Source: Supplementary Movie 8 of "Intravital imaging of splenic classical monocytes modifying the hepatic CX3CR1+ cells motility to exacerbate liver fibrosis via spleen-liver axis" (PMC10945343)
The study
The authors use repeated carbon tetrachloride (CCl4) injections to induce liver fibrosis in mice, with oil injections as control, and use intravital imaging, spleen removal, cell transfer and photoconversion to study where CX3CR1+ cells (mostly monocytes/macrophages) are and how they move.

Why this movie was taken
It films the exposed spleen of living, anaesthetised CX3CR1-KikGR mice, whose CX3CR1+ cells carry a protein that 405 nm light converts from green to red. The spleen was illuminated and imaged about 0.5 h later. Left panel: oil-treated; right panel: CCl4-treated. Green: unconverted CX3CR1+ cells (KikGreen); red: photoconverted CX3CR1+ cells (KikRed); blue: splenic vessels (anti-CD31-AF647). Spinning disk confocal, 20x objective. The printed clocks, apparently min:s, run from 00:00 to 20:08 (oil) and 19:49 (CCl4), over 60 frames (roughly 20 s apart). Scale bars 50 µm.

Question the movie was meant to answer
After illumination of the spleen, what colour are the CX3CR1+ cells, and how do they move in oil-treated compared with CCl4-treated mice?

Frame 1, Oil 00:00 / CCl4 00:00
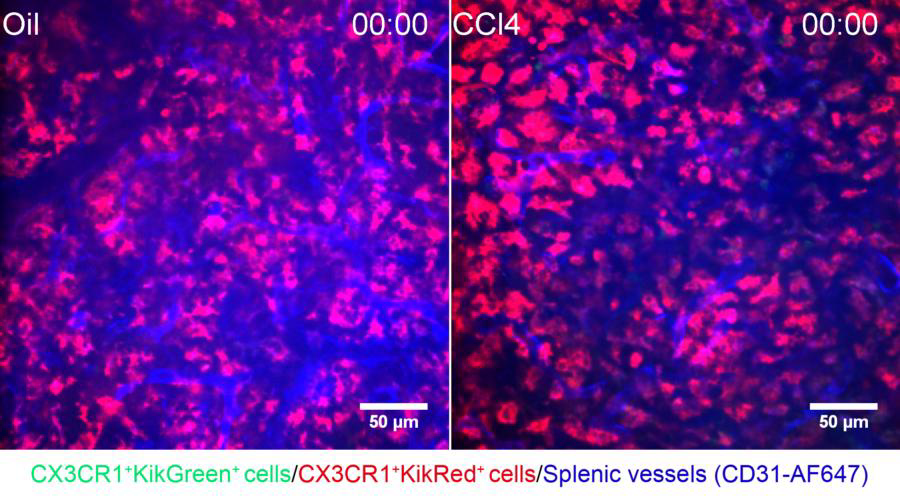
The spleen's red pulp, where this field probably lies, filters blood through an open circulation: blood leaves small vessels, percolates through a cellular meshwork and drains into venous sinuses. CX3CR1+ cells in this mesh need not be mature macrophages: in a CX3CR1 reporter mouse, most of those in the red pulp lacked macrophage markers and were probably reservoir monocytes (PMC8927419). In other injury models, such as heart infarction, such monocytes leave through the blood for the damaged organ; the experiment asks whether cells behave differently here when CCl4 is injuring the liver. Violet light irreversibly breaks KikGR's backbone beside the chromophore, so each converted cell carries a record of having been in the illuminated spleen, while unlit arrivals should remain KikGreen.

About half an hour after illumination, nearly every visible CX3CR1+ cell is KikRed in both mice. The CCl4 field also holds about eleven small, dim KikGreen bodies, mostly in the looser tissue, and the oil field about one, against more than 200 KikRed cells in each. Conversion was therefore efficient at this depth; the rest may be unlit arrivals or poorly converted cells. In the oil spleen, small, irregular, often branched cells crowd between CD31+ vessels. In the CCl4 spleen, plump cells cluster along one side and beside a vessel, while smaller, dimmer cells occupy the rest. That could reflect activation or recruitment, but region and imaging depth may differ too. Motility cannot be judged yet.

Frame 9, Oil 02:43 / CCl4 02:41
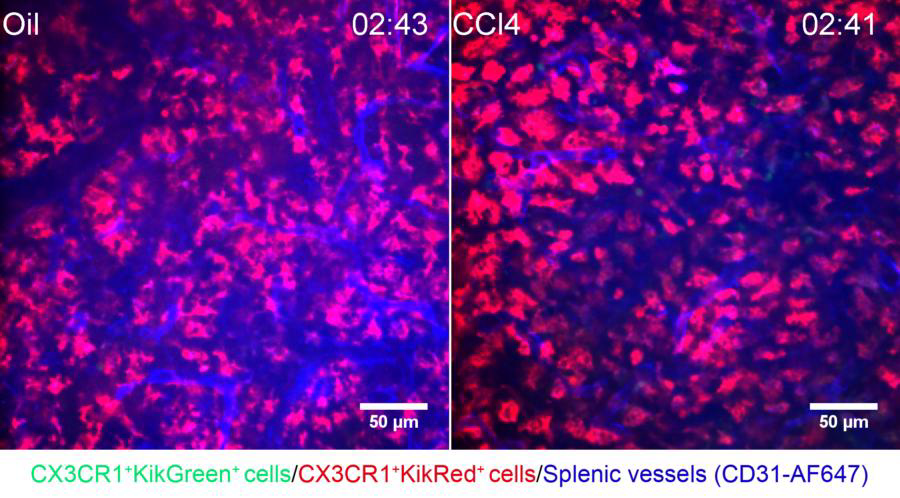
Most CX3CR1+ cells in both spleens are staying put. Over nearly three minutes, the same branched KikRed cells keep their places among the CD31+ vessels in the oil spleen, and the plump cells in the CCl4 spleen hold their clusters; against the surrounding tissue a typical cell shifts by no more than about 1 µm. Amoeboid leukocytes in other tissues can crawl several micrometres per minute, enough to cover about a cell length in this interval, so these cells are probably attached to the mesh. Staying put does not show that they are macrophages, since T cells observed in the red pulp were also mostly rounded and immotile (PMC7237890).

A minority in CCl4 is active. Along the edge of the plump cluster, one cell draws out a narrow process while its body hardly moves, suggesting local probing. In the looser tissue, a compact KikRed cell about 6 µm across creeps roughly 7 µm, as a crawling monocyte might. A KikGreen body about 5 µm wide becomes visible under the tip of the plump cluster after the first minute and then holds still, probably adhering. KikGreen stays sparse, at about a dozen bodies in CCl4 and one to three in oil, without increase. Cells carried in fast blood flow could be missed at 20-second intervals.

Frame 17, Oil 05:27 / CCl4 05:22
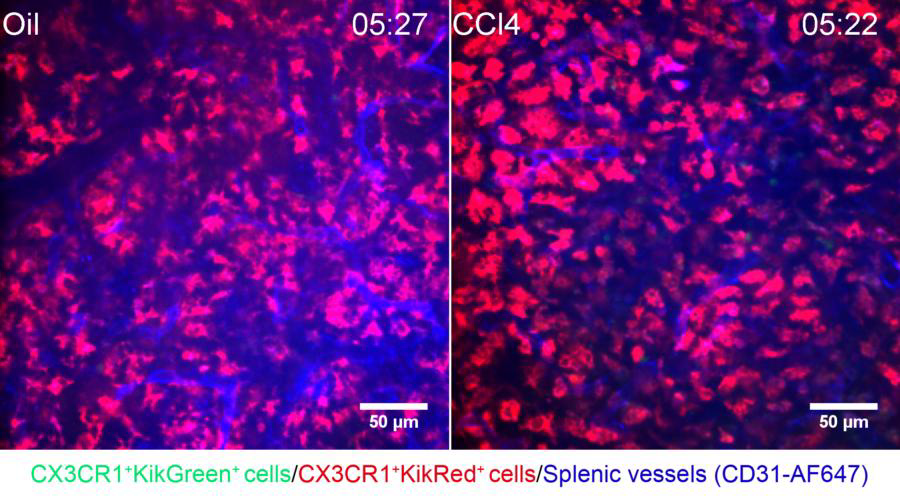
The large KikRed cells remain in place in both spleens, and the clearest movement now belongs to small KikGreen cells. Beside the CD31+ vessel in CCl4, the plump cells keep their positions and neighbours for another 2.7 minutes, so they are firmly attached, whether they are macrophages or settled monocytes. A few KikRed cells in the looser tissue look more joined up, but this happens in one step when the whole field shifts briefly, so it probably reflects depth rather than rearrangement.

The KikGreen body under the plump cluster holds its place until about 04:00, then moves roughly 14 µm within the next minute or so and comes to rest against the cluster's tip. About 5 µm wide and able to stop, start and travel against stationary neighbours, it behaves like a small leukocyte that adheres and then crawls. Toward the end, further KikGreen bodies come into view deeper in the cords.

The oil spleen shows the same behaviour more rarely: one KikGreen body stretches out and slides about 15 µm in a minute before fading, while another faint spot stays fixed on the curved vessel. The branched KikRed cells show no clear migration. Mobile KikGreen cells are therefore not special to CCl4, though fewer are visible in oil.

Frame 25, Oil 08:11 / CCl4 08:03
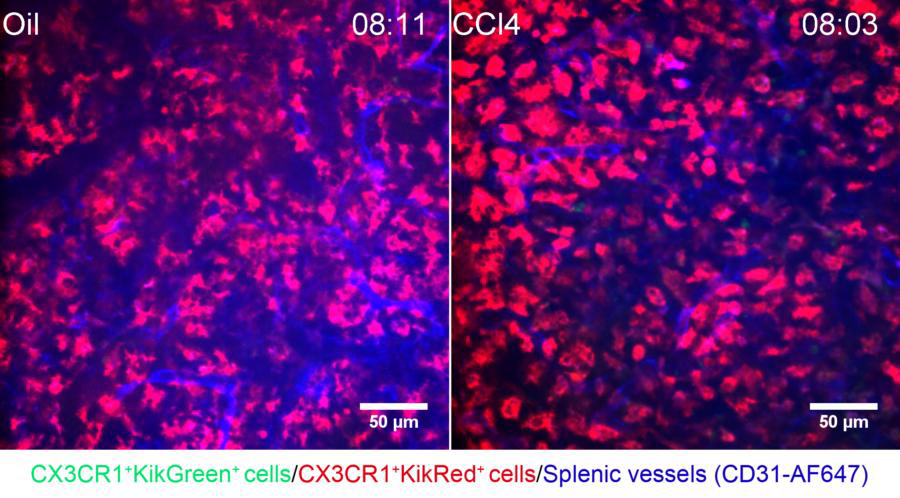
The splenic CX3CR1+ population remains mostly in residence after eight minutes, while individual KikGreen cells travel through it. In the CCl4 spleen, the plump KikRed cells by the CD31+ vessel keep both their places and their recognisable outlines, so they are neither leaving nor being replaced at a visible rate. A KikGreen cell about 7 µm wide crosses the looser tissue toward them, covering about 45 µm in two minutes and changing shape as it goes. It reaches the lower edge of the cluster at about 07:20 and stops there. This is an active search or a tumble along the cords ending in attachment: the roughly 20 µm/min pace is fast for crawling, so percolating blood may have helped to push it, and the arrest at a plump cell suggests adhesion. The earlier KikGreen body at the cluster's tip leaves it and moves about 16 µm into the looser tissue.

In the oil spleen, a KikGreen body near a vessel shifts about 7 µm over a little more than a minute and then fades, while the faint spot on the curved vessel stays fixed. The branched KikRed cells stay in place. So far, liver injury has not produced visible mass movement within the spleen, and about a dozen KikGreen bodies remain visible in CCl4 at any moment.

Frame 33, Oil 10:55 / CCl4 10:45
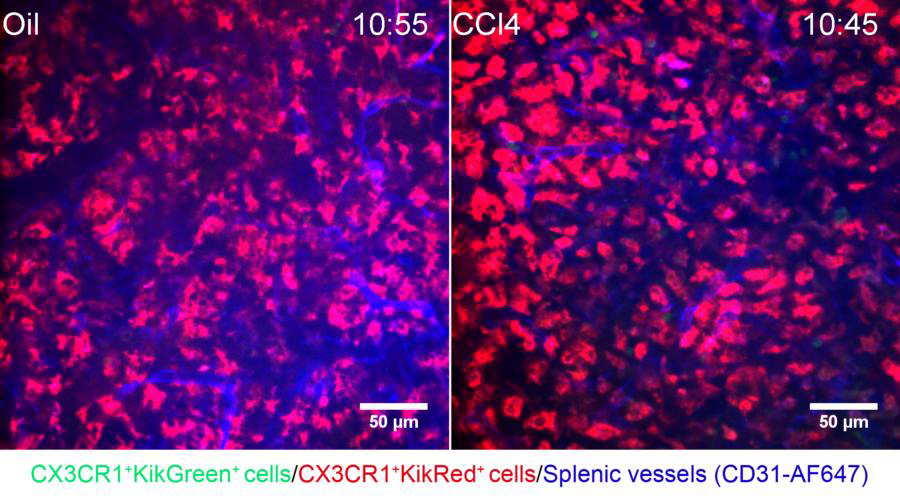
The KikRed population is still holding its ground in both spleens, while KikGreen cells move around it in CCl4 by stopping and starting. The cell that reached the lower edge of the plump cluster stays there until about 09:24, shifting and changing shape, and is gone in the next frame; detachment into flow or a step out of the imaged plane would both do this. At 09:44 another KikGreen cell, about 6 µm wide, appears as a curved body against the CD31+ vessel and travels about 20 µm in the next minute through the gap between plump cells. Its bending shape and continuous path fit an amoeboid leukocyte squeezing along the vessel. A small round KikRed cell in the looser tissue also creeps several micrometres, so converted cells can move too, but more slowly.

In the oil spleen, one faint KikGreen spot stays fixed on the curved vessel, and a second lingers just beyond it with only 1–2 µm of displacement, suggesting an adherent cell. The branched KikRed cells show no clear migration. KikGreen bodies stay at about a dozen in CCl4 and two or three in oil, so cells come and go without accumulating.

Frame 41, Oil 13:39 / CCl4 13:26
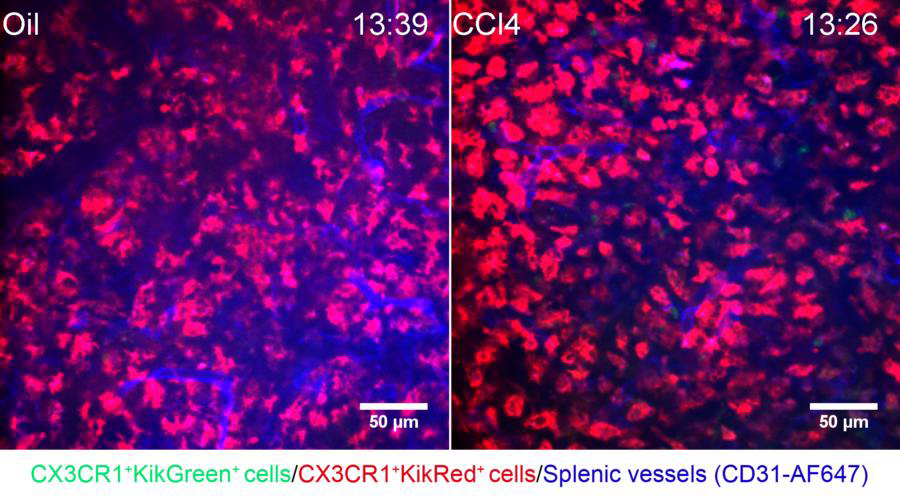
The KikRed cells stay anchored in both spleens, while KikGreen cells in CCl4 show two behaviours: crawling and lodging. The cell that came along the CD31+ vessel rounds a plump KikRed cell, moving about 12 µm in the first minute, then slows to about 8 µm over the remaining 1.7 minutes and becomes compact against that cell's far side. Slowing and rounding while in contact suggest that it is adhering, though the frames do not show what holds it. In the looser tissue away from the cluster, other KikGreen bodies, including a thin streak, keep their places within a few micrometres, fitting cells or processes lodged in the mesh. About a dozen remain visible, so KikGreen cells are not visibly replacing the converted population.

A few small KikRed cells move as well. One round cell about 5 µm across creeps about 6 µm through the looser tissue, and beyond the end of the CD31+ vessel another separates from the neighbour it was touching. Both are far slower than the KikGreen cell was at first, and they remain exceptions among settled neighbours.

In the oil spleen, branched cells keep their arrangement around the vessels, with no directed migration visible.

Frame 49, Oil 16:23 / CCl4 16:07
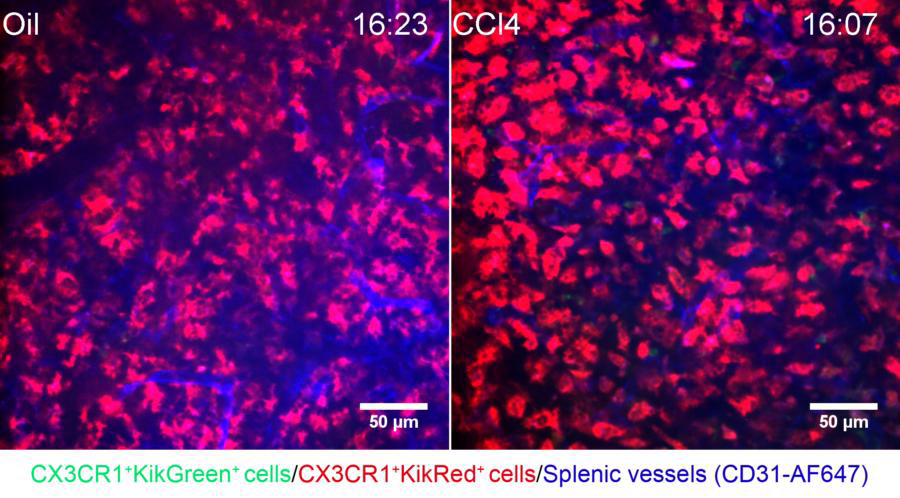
The KikRed cells remain resident in both spleens, and in CCl4 the clearest activity is local reshaping and arrest. Just below the forked end of the CD31+ vessel, one KikRed cell becomes a more continuous arch, while a nearby rounded cell looks more elongated and joined to the smaller body above it. Their positions barely change, so they may be probing or spreading on the mesh; but the vessel fork brightens while its straight segment fades, which points to a slow change of depth that could produce the same outlines. Beyond the vessel, the small KikRed cell that had left its neighbour creeps another 7 µm or so.

The KikGreen cell that had crawled along the vessel now stays beside its plump neighbour, shifting only about 5 µm in more than two minutes, and then dims in the last frame while still detectable. Gradual dimming fits a cell sliding out of the imaged plane better than abrupt release into flow. The KikGreen streak and a spot in the looser tissue persist, and a new KikGreen spot comes into view deeper in the cords. KikGreen cells still do not visibly accumulate.

In the oil spleen, the branched cells keep their places, with no clear migration.

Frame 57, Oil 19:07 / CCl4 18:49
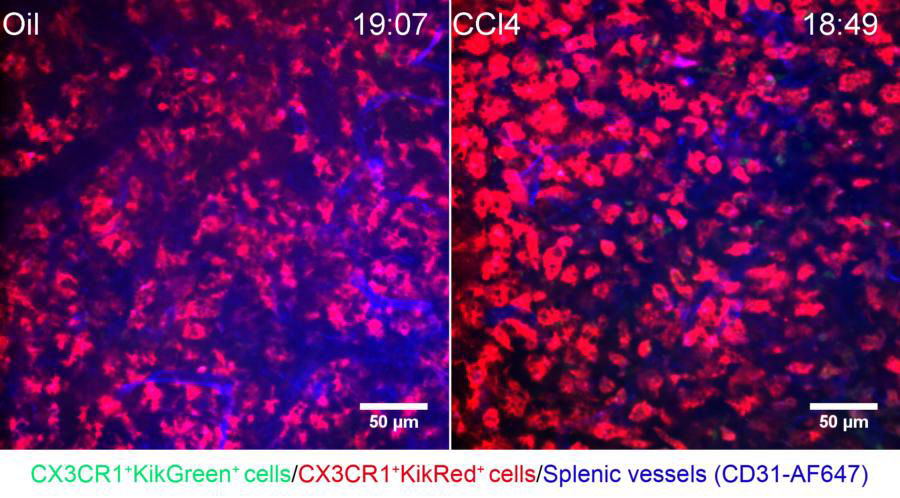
The KikRed population stays anchored in both spleens for another 2.7 minutes, and the sparse KikGreen signals in CCl4 split into settled and transient ones. In the looser tissue below the vessel fork, one KikGreen spot keeps its place among the KikRed cells, and a thin KikGreen streak nearby persists throughout, fitting cells or processes lodged in the mesh. By contrast, a spot deeper in the cords is lost within the first minute, and only a trace remains of the cell that had stopped beside the vessel. Meanwhile a KikGreen body becomes clearer against a plump cell at the upper margin. Losses and gains balance, leaving about a dozen bodies, so there is no accumulation.

More of the plump KikRed cells show dark internal gaps about 3 µm wide. The CD31+ fork stays clear while the straight segment continues to fade, so the imaged depth is probably changing slowly, cutting cells through their interiors and bringing some KikGreen bodies into view as others are lost. The gaps could be nuclei or phagosomes; red-pulp macrophages are known to engulf aged red cells.

In the oil spleen, cells and vessels keep their arrangement and no migration is visible.

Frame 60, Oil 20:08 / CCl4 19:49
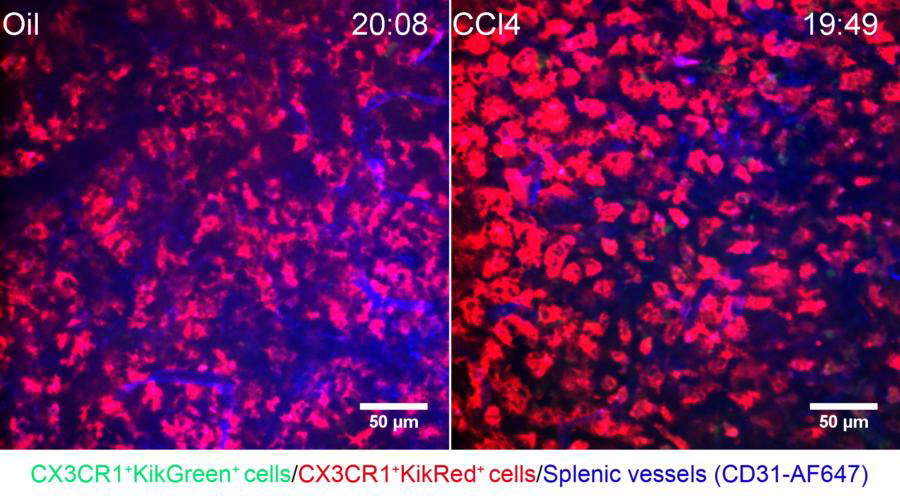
The KikRed population stays in residence through the last minute in both spleens, so this movie ends as a record of efficient labelling and largely stationary cells, with movement confined to a small minority. In CCl4, the elongated cell below the vessel fork becomes ragged and neighbouring plump cells change outline together, mostly in the last step. The straight CD31+ segment, already faint, dims a little further. Such simultaneous change probably reflects a slightly different depth rather than coordinated reshaping. Many plump cells still show the dark internal gaps seen a minute earlier.

The KikGreen spot and streak in the looser tissue persist, again fitting lodged cells or processes. The KikGreen body beside a plump cell at the upper margin brightens without changing place, so it is probably coming into focus rather than arriving now.

Oil cells also hold position. Over 20 minutes, CCl4 differs from oil in having more KikGreen bodies, some of them crawling, and a cluster of plump cells, but not in mass migration of KikRed cells. Slow release, or rapid exit in blood between frames, remains possible; KikRed cells found in the liver would test it.

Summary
CX3CR1+ cells live in the splenic mesh, where blood percolates past them. Violet light permanently marked those present as KikRed, while unlit cells should remain KikGreen. At 00:00, about half an hour after illumination, nearly all visible cells in both spleens are KikRed, so labelling was efficient.

In oil, small branched KikRed cells keep recognisable groups beside the same CD31+ vessels from 00:00 to 20:08. In CCl4, plump cells crowd along one side and also stay in place: over any 2.7 minutes a typical KikRed cell in either spleen shifts by about 1 µm. The CCl4 tissue itself slides by roughly 8 µm, and its depth changes, so the straight vessel fades and cell outlines differ by 19:49. A small mobile minority stands out. KikGreen cells 5–7 µm wide crawl, stop and vanish in CCl4: one crosses about 45 µm between 05:22 and 07:23, and another travels about 30 µm along the vessel and round a plump cell from 09:44 before arresting there. A few small KikRed cells creep more slowly. About a dozen KikGreen bodies are visible in CCl4 at any time and about two in oil, without accumulation.

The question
The movie answers the colour question clearly: CX3CR1+ cells are overwhelmingly KikRed in both mice from 00:00 to the end. It answers the movement question partly. KikRed cells are mainly stationary in both spleens, with a few in CCl4 creeping at about 3 µm/min, while the fastest KikGreen cells in CCl4 reach about 20 µm/min. Oil also has an occasional moving KikGreen body, as near 04:30, so the behaviour is not unique to injury. No mass departure is visible in either spleen. One field per condition, one plane and 20-second intervals cannot establish a treatment difference or exclude exit through blood. In the paper's closer companion movie, a marked small KikRed cell changes place in or beside a CCl4 splenic vessel, and KikGreen cells appear in both mice.

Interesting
First, the CCl4 cluster cells look plumper than the branched oil cells, although cell sizes across the two whole fields overlap widely. This could mean macrophage activation or recruited monocytes maturing. Staying put does not identify them: in a reporter mouse, most CX3CR1+ red-pulp cells lacked macrophage markers (PMC8927419). Region and depth may also differ. Depth-matched volumes from several mice, with F4/80 and Ly6C staining, would test it.

Second, some KikGreen bodies in CCl4 crawl, change shape and arrest beside plump cells (05:22 to 16:07), while others stay lodged for many minutes. Their size and movement fit small leukocytes, probably unlit monocytes arriving in blood, better than debris. Those that move are probably cells; fixed ones may be fragments, autofluorescence or poorly converted cells. Transfer of unlit labelled cells, with non-KikGR controls, would separate these.

Third, several CX3CR1+ cells in CCl4 have dark internal gaps about 3 µm wide, about twice as many by 18:49 as at 16:07 as the depth changes. They could be nuclei or phagosomes. Several gaps in one cell, and a honeycombed KikRed body in the closer companion movie, favour vacuoles that may hold engulfed red cells. A nuclear dye and labelled red cells would decide.

